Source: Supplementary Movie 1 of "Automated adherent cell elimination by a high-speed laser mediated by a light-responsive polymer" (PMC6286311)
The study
The authors grow human induced pluripotent stem cells (hiPSCs) on dishes coated with a thin azobenzene polymer that turns 405 nm laser light into local heat. A neural network, trained on phase-contrast images and an undifferentiated-cell probe (rBC2LCN-FITC), classifies regions as undifferentiated or spontaneously differentiated; the laser can be aimed at chosen regions.

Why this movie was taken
It demonstrates the LiLACK instrument's procedure. It appears to be an edited screen recording of the control software (tool panel at left, tiled phase-contrast view of a dish at right) plus captioned slides, including a side-by-side comparison. For this application the methods give 201B7 hiPSCs, feeder-free, 7 days in 35 mm dishes, with a 50 µm beam, 0.8 W, 100 mm per second, lines 25 µm apart; that the movie used exactly these is assumed. Imaging is label-free phase contrast. Red outlines probably mark software-selected regions (not defined in the text). Trypan blue, named on a slide, stains dead cells. Real timing is not given; the small green bar's label is unreadable.

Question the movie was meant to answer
Which regions does the system select, and how do cells inside and outside them look before and after laser irradiation?

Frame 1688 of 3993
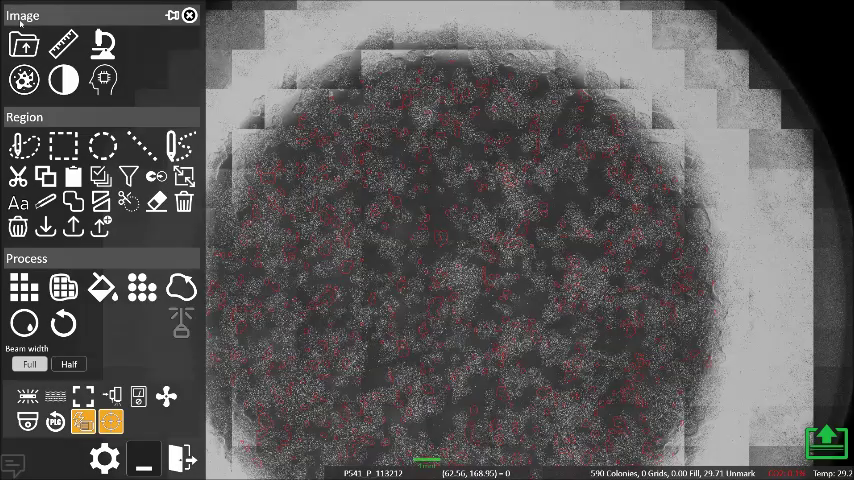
The dish holds a feeder-free culture of human iPSCs on an azobenzene polymer film. In such cultures, undifferentiated cells adhere to one another through E-cadherin and divide as compact epithelial colonies, while some cells spontaneously lose the pluripotency network (OCT4, NANOG), often flattening and loosening their contacts. Left in place, the differentiated cells can spread through the culture and contaminate later passages. The polymer absorbs 405 nm light and releases it as heat, so the cells lying directly on a scanned line should be injured, probably through protein denaturation and membrane rupture, while neighbours a short distance away are spared. The experiment will test whether killing stays within the regions the software selects.

At this point the colonies have grown into irregular, partly merged islands, whose many refractile cells and cell edges give a speckled phase texture, separated by darker gaps that look sparse or cell-free. Outlines are scattered across the dish as many small patches, and the title just before says the laser will remove "unnecessary differentiated cells", so they most likely mark regions the classifier called differentiated. Read that way, differentiation is dispersed rather than confined to one zone, but single cells cannot be resolved here to check. The status line lists 590 "colonies", probably the selected regions. No cleared tracks are visible and the laser control is still greyed out, so this is probably the culture before irradiation.

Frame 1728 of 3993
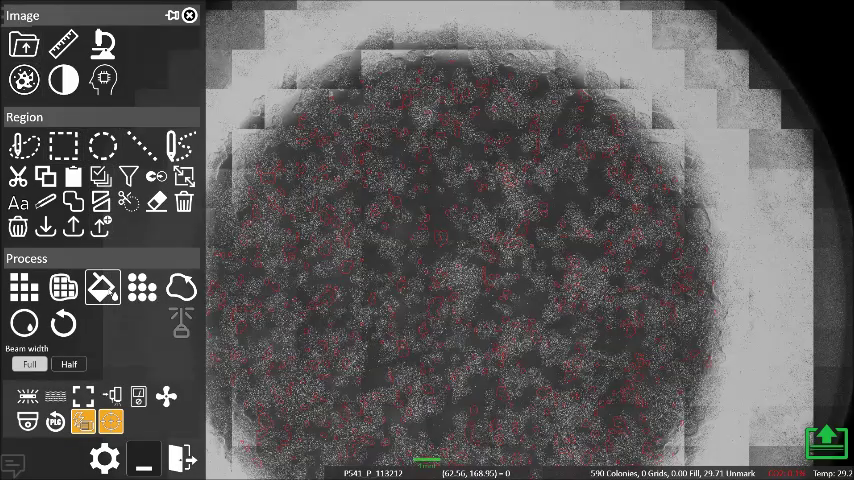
The culture shows no change: the colonies, the gaps between them and the scattered outlines are identical, and the status line still reads 590 colonies and zero fill. This is probably a stored tiled scan rather than a live view, so the stillness does not tell us whether the cells were moving or dividing.

The operator has moved to the fill tool, which probably lays laser lines across each outlined patch. Filling matters because the heat injures mainly cells close to the beam's path, so tracing only a patch's border would leave its interior alive to regrow. If the assumed settings apply, a 50 µm beam on lines 25 µm apart would overlap between passes, leaving no untouched strip wide enough to shelter an iPSC, typically 10 to 20 µm across. No cell has visibly been injured yet, which supports reading this as the culture before irradiation.

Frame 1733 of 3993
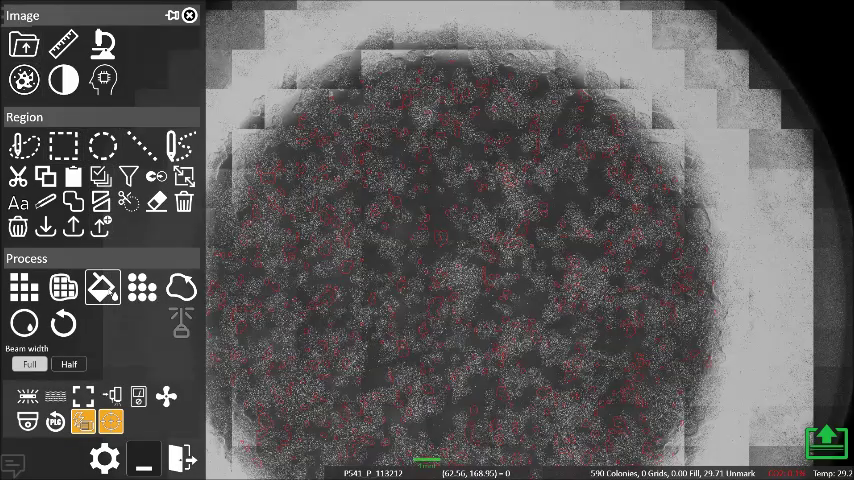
The culture shows no change over these five frames. The iPSC islands, the gaps between them and the outlined patches all match the previous frame, and no cell shows any sign of heating or death, although a stored scan would not show one.

The status line reads a temperature of about 29.2 °C and flags CO2 at 0.1%. If these describe the chamber around the dish, the cells are below their usual 37 °C and 5% CO2. Human cells generally slow their metabolism and division when cooled, and bicarbonate-buffered medium drifts alkaline as CO2 escapes, so a short procedure would probably limit stress on the iPSCs meant to survive. The frames show no such stress, and a stored scan could not reveal it.

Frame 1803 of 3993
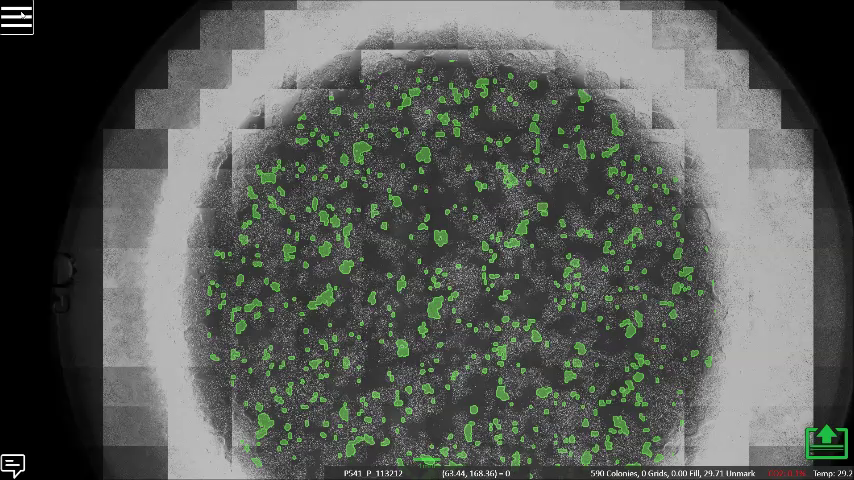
The culture itself does not change: the iPSC islands and the gaps between them keep the same pattern. The new solid patches are probably the planned laser fill, not rBC2LCN-FITC signal or dead cells. They appear together early in the interval and then stay fixed, whereas heat injury would probably spread patch by patch as the beam scanned.

Against the 1 mm scale bar, a typical patch is roughly 0.2 mm across, some ten to twenty iPSC widths, so each target is a local cluster of cells rather than a single cell. Several larger patches appear to lie over darker areas beside or between the speckled islands. The first note called such areas sparse or cell-free, but some may hold flattened differentiated cells, since thin, spread cells give little phase contrast; the overlay hides the cells needed to check. The range of patch sizes could reflect differentiation starting in many places and expanding or merging to different degrees, although the classifier's boundaries could also produce it.

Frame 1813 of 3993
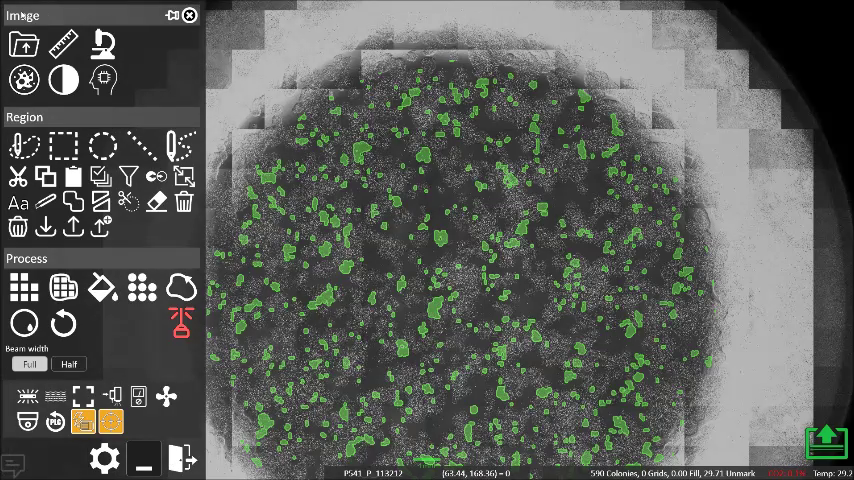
The culture shows no change: the iPSC islands, the gaps and the filled patches keep the same pattern while the operator reopens the tool panel. No cell shows injury, though the display could be a stored scan and would then hide it.

The panel shows the beam width set to "Full" rather than "Half", which probably sets how wide a strip of polymer is heated in each pass, and so how far killing could spill past a patch's edge. If the assumed settings apply, a 50 µm beam moving at 100 mm per second stays over any point for about half a millisecond. By my estimate, heat diffuses only some 15 to 20 µm through water in that time, roughly one iPSC's width. Neighbours beyond that margin would probably be spared, but cells touching a patch could still be harmed. The frames do not yet test this.

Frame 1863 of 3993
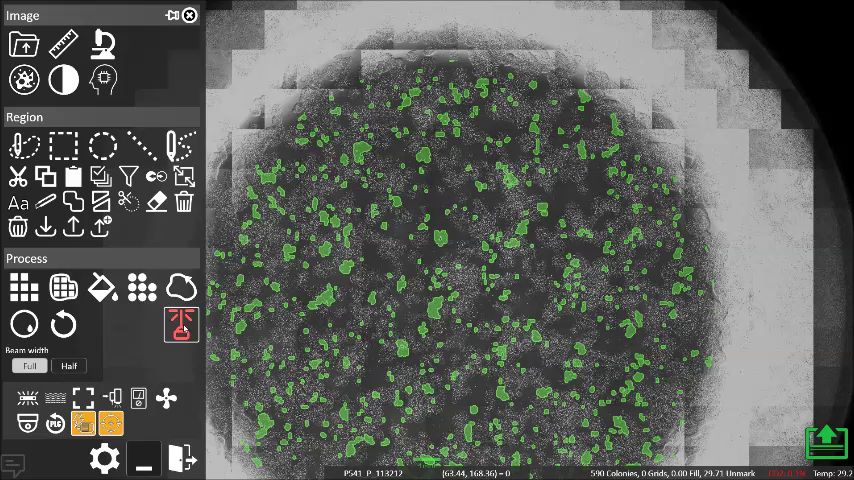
The culture shows no change: the iPSC islands, the gaps and the filled patches stay fixed while the pointer moves onto a control that looks like the laser trigger and rests there. Nothing shows that the beam has fired, so these cells still serve as the picture before irradiation, with the stored-scan caveat unchanged.

When the beam does fire, heat from the polymer may not be the only stress. Violet light is known to excite flavins and porphyrins inside cells, producing reactive oxygen species. With the assumed settings, I estimate roughly 16 J per square centimetre per pass, enough that some photochemical stress is plausible. Heat strong enough to rupture membranes would probably let trypan blue in quickly, whereas oxidative damage would more likely kill over hours. Separating the two would need the same scan on cells without the light-absorbing polymer, which these frames do not show.

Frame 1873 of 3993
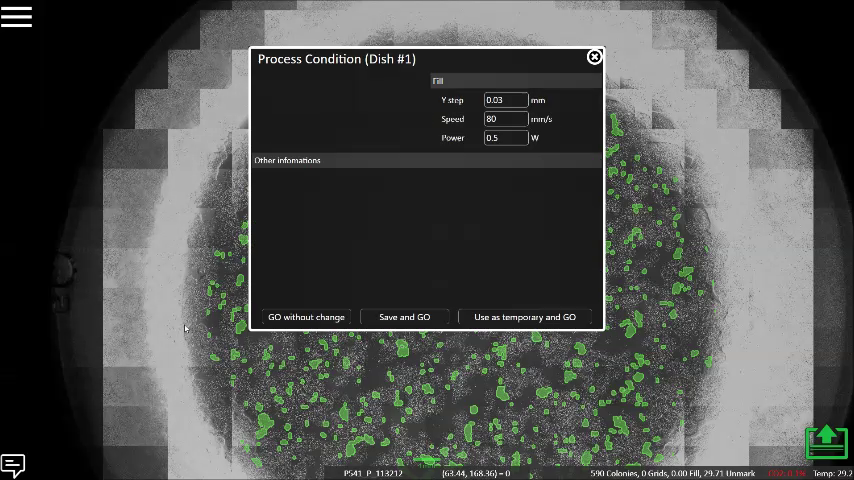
The iPSC islands, the gaps and the filled patches have not changed, and the laser dialog is still waiting for a "GO", so these cells have probably not been irradiated yet.

The dialog lists 0.5 W, 80 mm per second and a 0.03 mm line step, so the settings assumed in earlier notes do not match those offered here, though the operator could still edit them and 0.03 may be a rounded 0.025. If the beam is 50 µm wide, adjacent passes still overlap by about 20 µm, leaving no unexposed strip for a cell to survive in. My dose estimate falls from 16 to about 12.5 J per square centimetre per pass, and peak heating by perhaps 30%. That matters because protein denaturation rises steeply with temperature, so a modest drop could leave some cells injured rather than killed outright. Weaker heating would also probably narrow the damaged margin around each patch, favouring neighbouring iPSCs. Neither outcome can be seen yet.

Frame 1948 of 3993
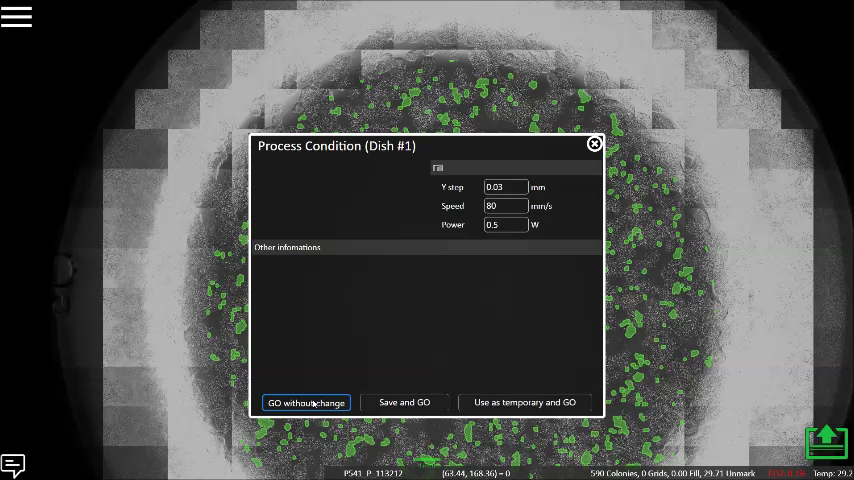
The iPSC islands and the selected patches show no change, and no cell has visibly been injured; with the stored-scan caveat, this still serves as the culture before irradiation. The pointer has settled on "GO without change" with 0.5 W, 80 mm per second and a 0.03 mm step still listed, so these are probably the settings the cells will receive, though the open dialog does not show that the beam has fired.

If the beam is 50 µm wide, those settings would not heat every cell equally. Inside a patch, strips about 20 µm wide would be crossed twice, alternating with strips about 10 µm wide crossed once. An iPSC is wide enough to straddle both, so most cells would probably get some double exposure. Cells at a patch's edge may be crossed only once, by the beam's weaker flank, making them the likeliest survivors and a possible source of regrowth.

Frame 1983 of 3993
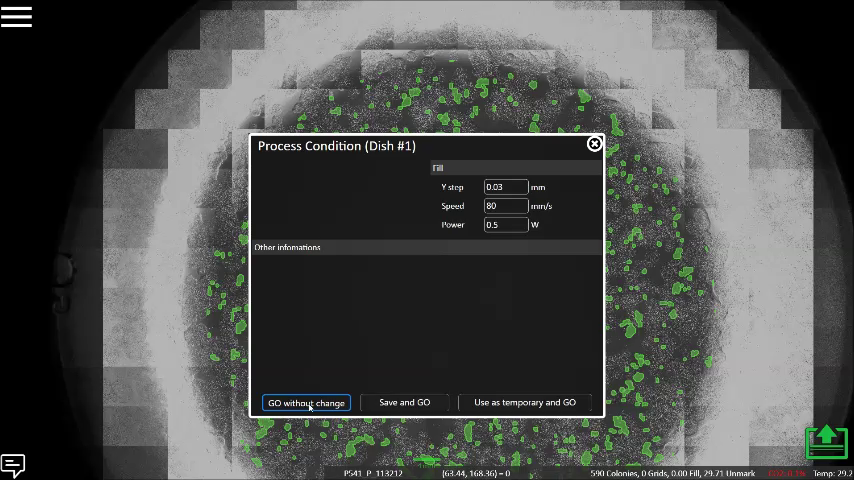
The iPSC islands, the gaps and the selected patches show no change, and no cell has visibly been injured. The dialog is still open with the same settings and the pointer still rests on "GO without change", so the beam has probably not fired.

The pause matters because the laser plan is fixed to an earlier scan, while the living cells are free to move beneath it. In other cultures, iPSCs typically creep some tens of micrometres per hour or less, and more slowly when packed in colonies or cooled. A delay of a few minutes should therefore shift them by much less than a cell width, keeping the plan aligned with its targets. A long delay could carry some differentiated cells out of a patch, or neighbouring iPSCs into it. A stored scan cannot show such drift, and the real elapsed time is unknown.

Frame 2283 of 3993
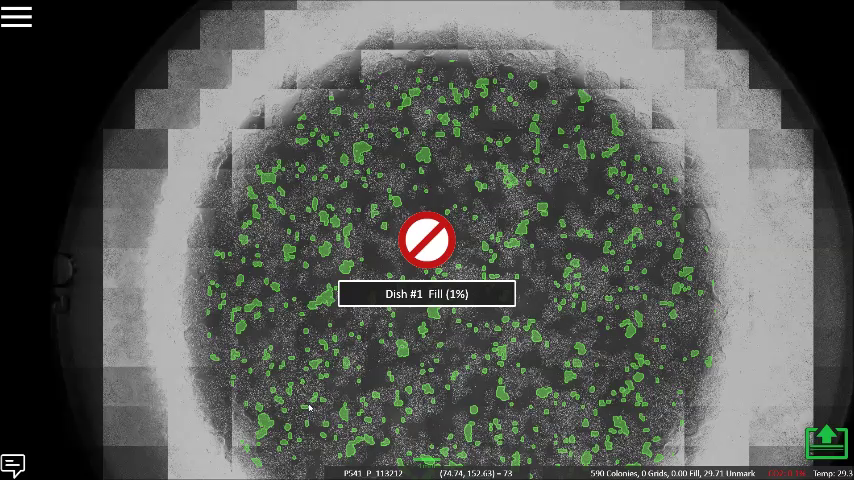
The first selected cells are probably now being heated, since the dialog has closed and a progress message reads "Fill (1%)" after a blank start-up period. The figure could include stage positioning, so it does not prove that a cell has been hit. The iPSC islands, gaps and patches look unchanged, but 1% of the plan would be only about six patches' worth, hidden under the overlay and perhaps shown on a stored scan.

If the beam is on, killing should proceed patch by patch, leaving most selected cells alive for now. Each dying cell would probably leak ATP and potassium through its ruptured membrane. In other epithelia, such leakage sets off brief calcium waves in neighbours, which iPSCs could relay through gap junctions. The surviving iPSCs may thus sense nearby deaths without being heated themselves, a response that label-free imaging would not report.

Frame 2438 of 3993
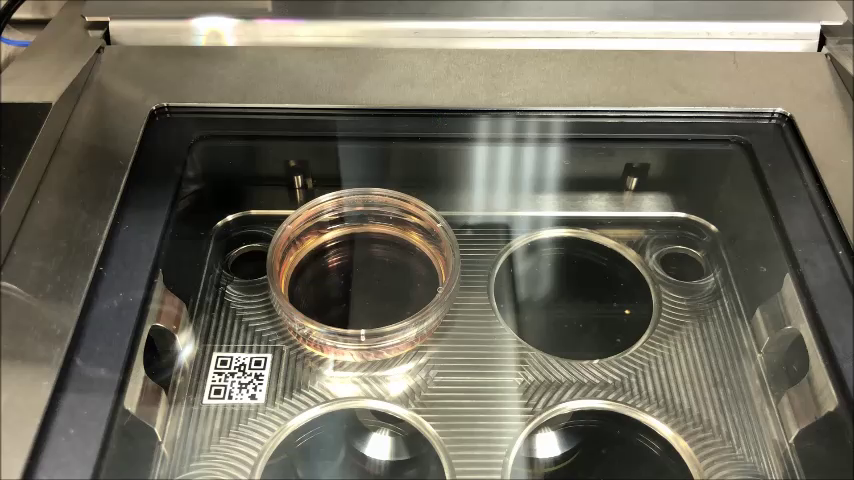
The selected cells are probably being heated in small batches. The fill counter rises from 1% to 4%, about 24 patches' worth if patches count equally, while the rest wait. The islands and patches do not change before the movie cuts to the dish, which strengthens the case for a stored scan, though the overlay could hide injury. No beam or cell is visible in the dish shot, so it cannot confirm killing.

The dish does show that targeted and spared cells share one pool of medium. If it holds about 2 mL, a 0.5 W beam would warm the whole pool by at most 0.06 °C per second, so cells on the polymer should get a brief local spike while the medium acts as a heat sink. Contents leaking from ruptured cells would also be diluted, limiting toxicity to surviving iPSCs. The orange tint does not tell us whether low CO2 has made the medium alkaline, because azobenzene polymer and phenol red could both contribute.

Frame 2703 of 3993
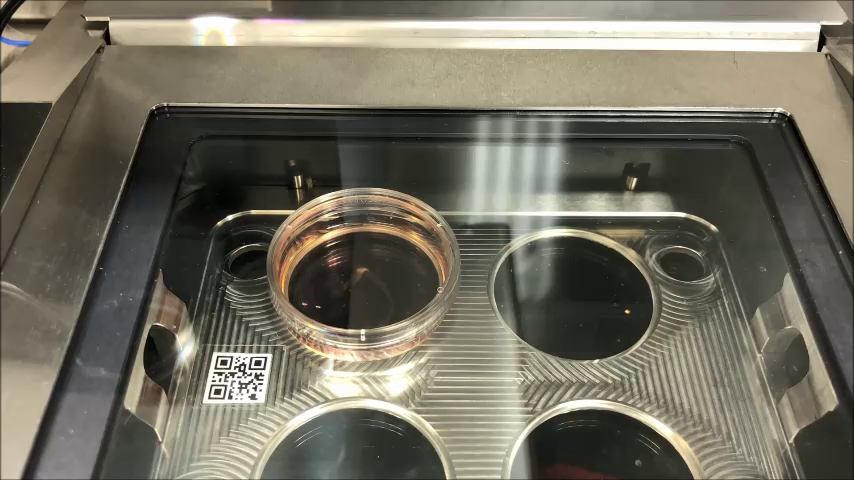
The cells are probably not under the laser in this stretch: no violet light appears in the dish or the openings, and this distant view cannot show the cells themselves. The dish stays put while the view beneath it changes. Early on, paired bright reflections sweep across the empty openings and then the dish before vanishing; late in the interval a faint glow appears beneath the dish and persists, and the view through a neighbouring opening changes too. These changes are probably optics moving into position. The glow is not the violet expected of a 405 nm beam and could be reflected room light.

If the optics move and the dish does not, the medium should stay calm, with little added shear to lift injured cells or carry debris onto surviving colonies. Survivors next to killed cells would still lose E-cadherin contacts on one side. Fully dissociated human iPSCs are known to die through ROCK-driven actomyosin contraction and blebbing, but bordering cells would probably tolerate a partial loss if their remaining colony contacts held. That could help confine death to the selected patches, a prediction that needs cell-level images after irradiation.

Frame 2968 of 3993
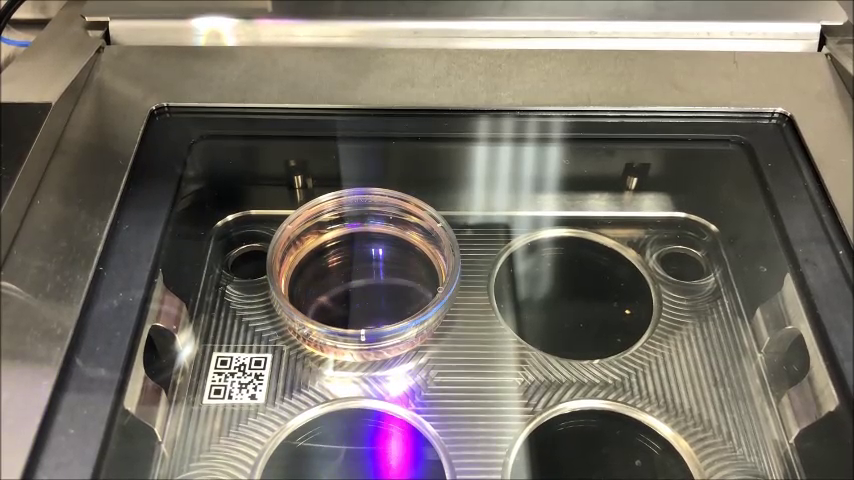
The selected cells are probably now being heated: violet streaks, consistent with the 405 nm laser, appear in the dish early in the interval, the movie's first direct sign of irradiation, though no cell or injury is resolved. The light comes in at least seven separate bursts before another at the end, most accompanied by a strong glow at the neighbouring opening that is probably reflected. The streaks return to the same part of the dish, shifting by only some 5 mm, so a limited band of patches is probably being treated. The pale reflections beneath the dish swing repeatedly from side to side, lit or dark, as expected if the optics sweep back and forth under it. The doubled streak could be two beam positions or a reflection. Camera timing may exaggerate the flicker, but exposure is probably broken into bursts as the beam passes from patch to patch.

Such breaks would matter to the cells. By my estimate, a 50 µm heated strip cools within several milliseconds. In a small patch, the next line could arrive before the last has cooled, adding to the cells' heat load; in a wide patch, they would recover more between passes. Pauses between patches would let nearby iPSCs cool, helping keep protein denaturation local.

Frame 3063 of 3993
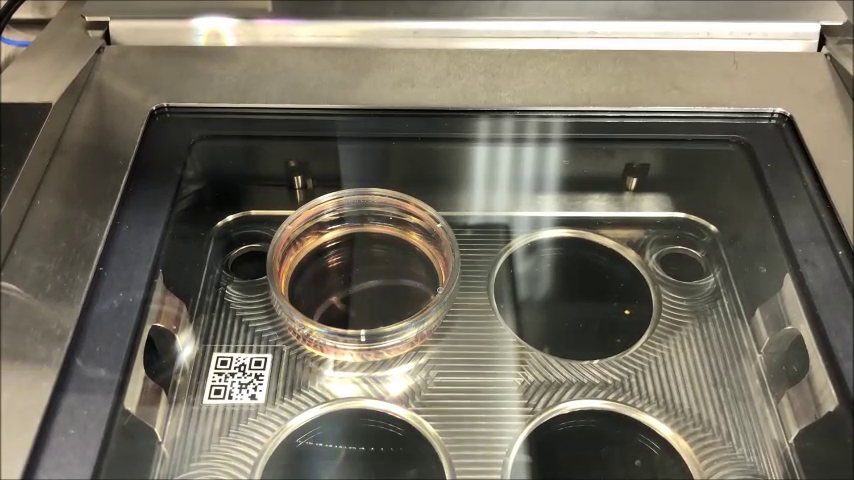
The selected cells are probably still being treated in short bursts, with no laser light visible for most of this interval. After the first streaks go out, violet light returns to the dish twice more, once as a thin streak and once strongly, each time with a glow at the neighbouring opening, and is gone again by the end. Reflections beneath the stationary dish keep swinging from side to side in dark and lit periods alike, so the optics probably sweep continuously and the beam opens only when they cross a selected patch. This supports the burst pattern proposed earlier, although camera timing could miss short exposures.

During the dark periods, cells already hit may diverge in fate. Cells with extensively denatured proteins and membranes cannot recover, but those at a patch's edge may be only partly injured. In other animal cells, calcium entering through small tears triggers membrane resealing within seconds to minutes, and HSF1 then induces chaperones such as HSP70. Such survivors could exclude trypan blue if stained after resealing. No cell is resolved here, so neither death nor repair is shown.

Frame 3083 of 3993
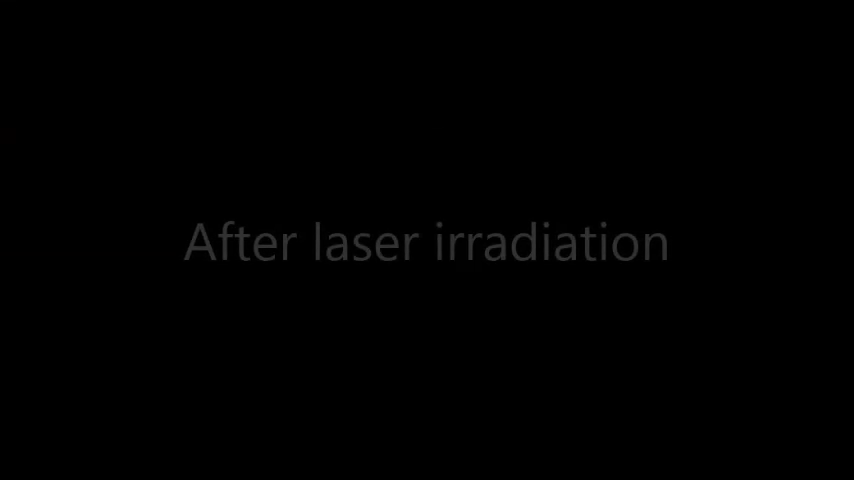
The cells are out of view: the dish shot gives way to a title reading "After laser irradiation", so the movie treats exposure as finished without showing any cell's response. The fill counter last read 4%, so most of the treatment was probably cut out, and the time since each patch was hit is unknown.

That delay will shape what the next images mean. Cells killed by abrupt heating can be partly fixed in place as their proteins coagulate, so soon afterward they may still adhere and look granular or shrunken in phase contrast. Hours later, failing integrin attachments and medium changes would probably leave bare gaps, which surviving iPSCs could begin to cover. A patch that still holds cells is therefore not necessarily a patch of survivors; trypan blue would help distinguish ruptured cells from intact ones.

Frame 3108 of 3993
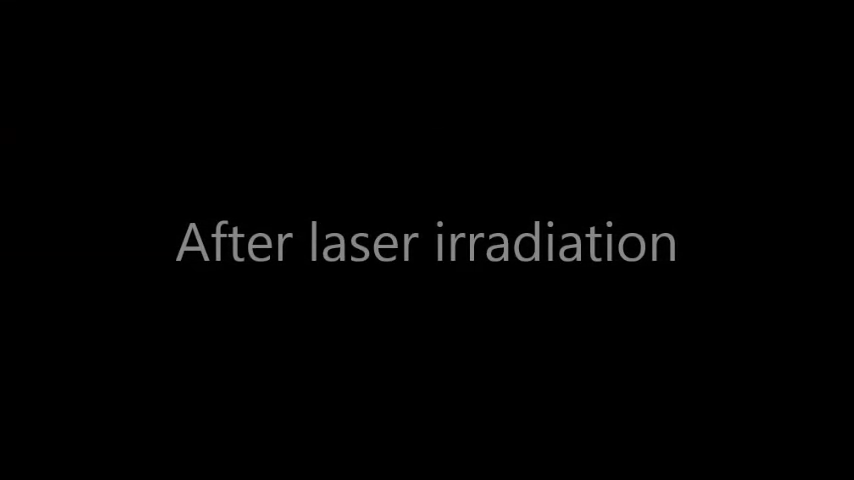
The cells remain out of view: only the "After laser irradiation" title brightens over this interval, so it adds no evidence of death, survival or repair, and gives no clue to how long the cells have been recovering.

When the cells return, phase contrast will report injury only indirectly. A ruptured cell leaks soluble protein, so its refractive index falls toward that of the medium and it should look flatter and paler, with a sharper nucleus. Coagulated protein that stays behind would instead scatter light and look coarse. Rounded, bright cells would be harder to read, because living iPSCs also round up in mitosis or when they loosen their attachments. The most useful test will therefore be whether the change stops at the borders of the selected patches, while iPSCs just outside keep their compact, textured colony appearance.

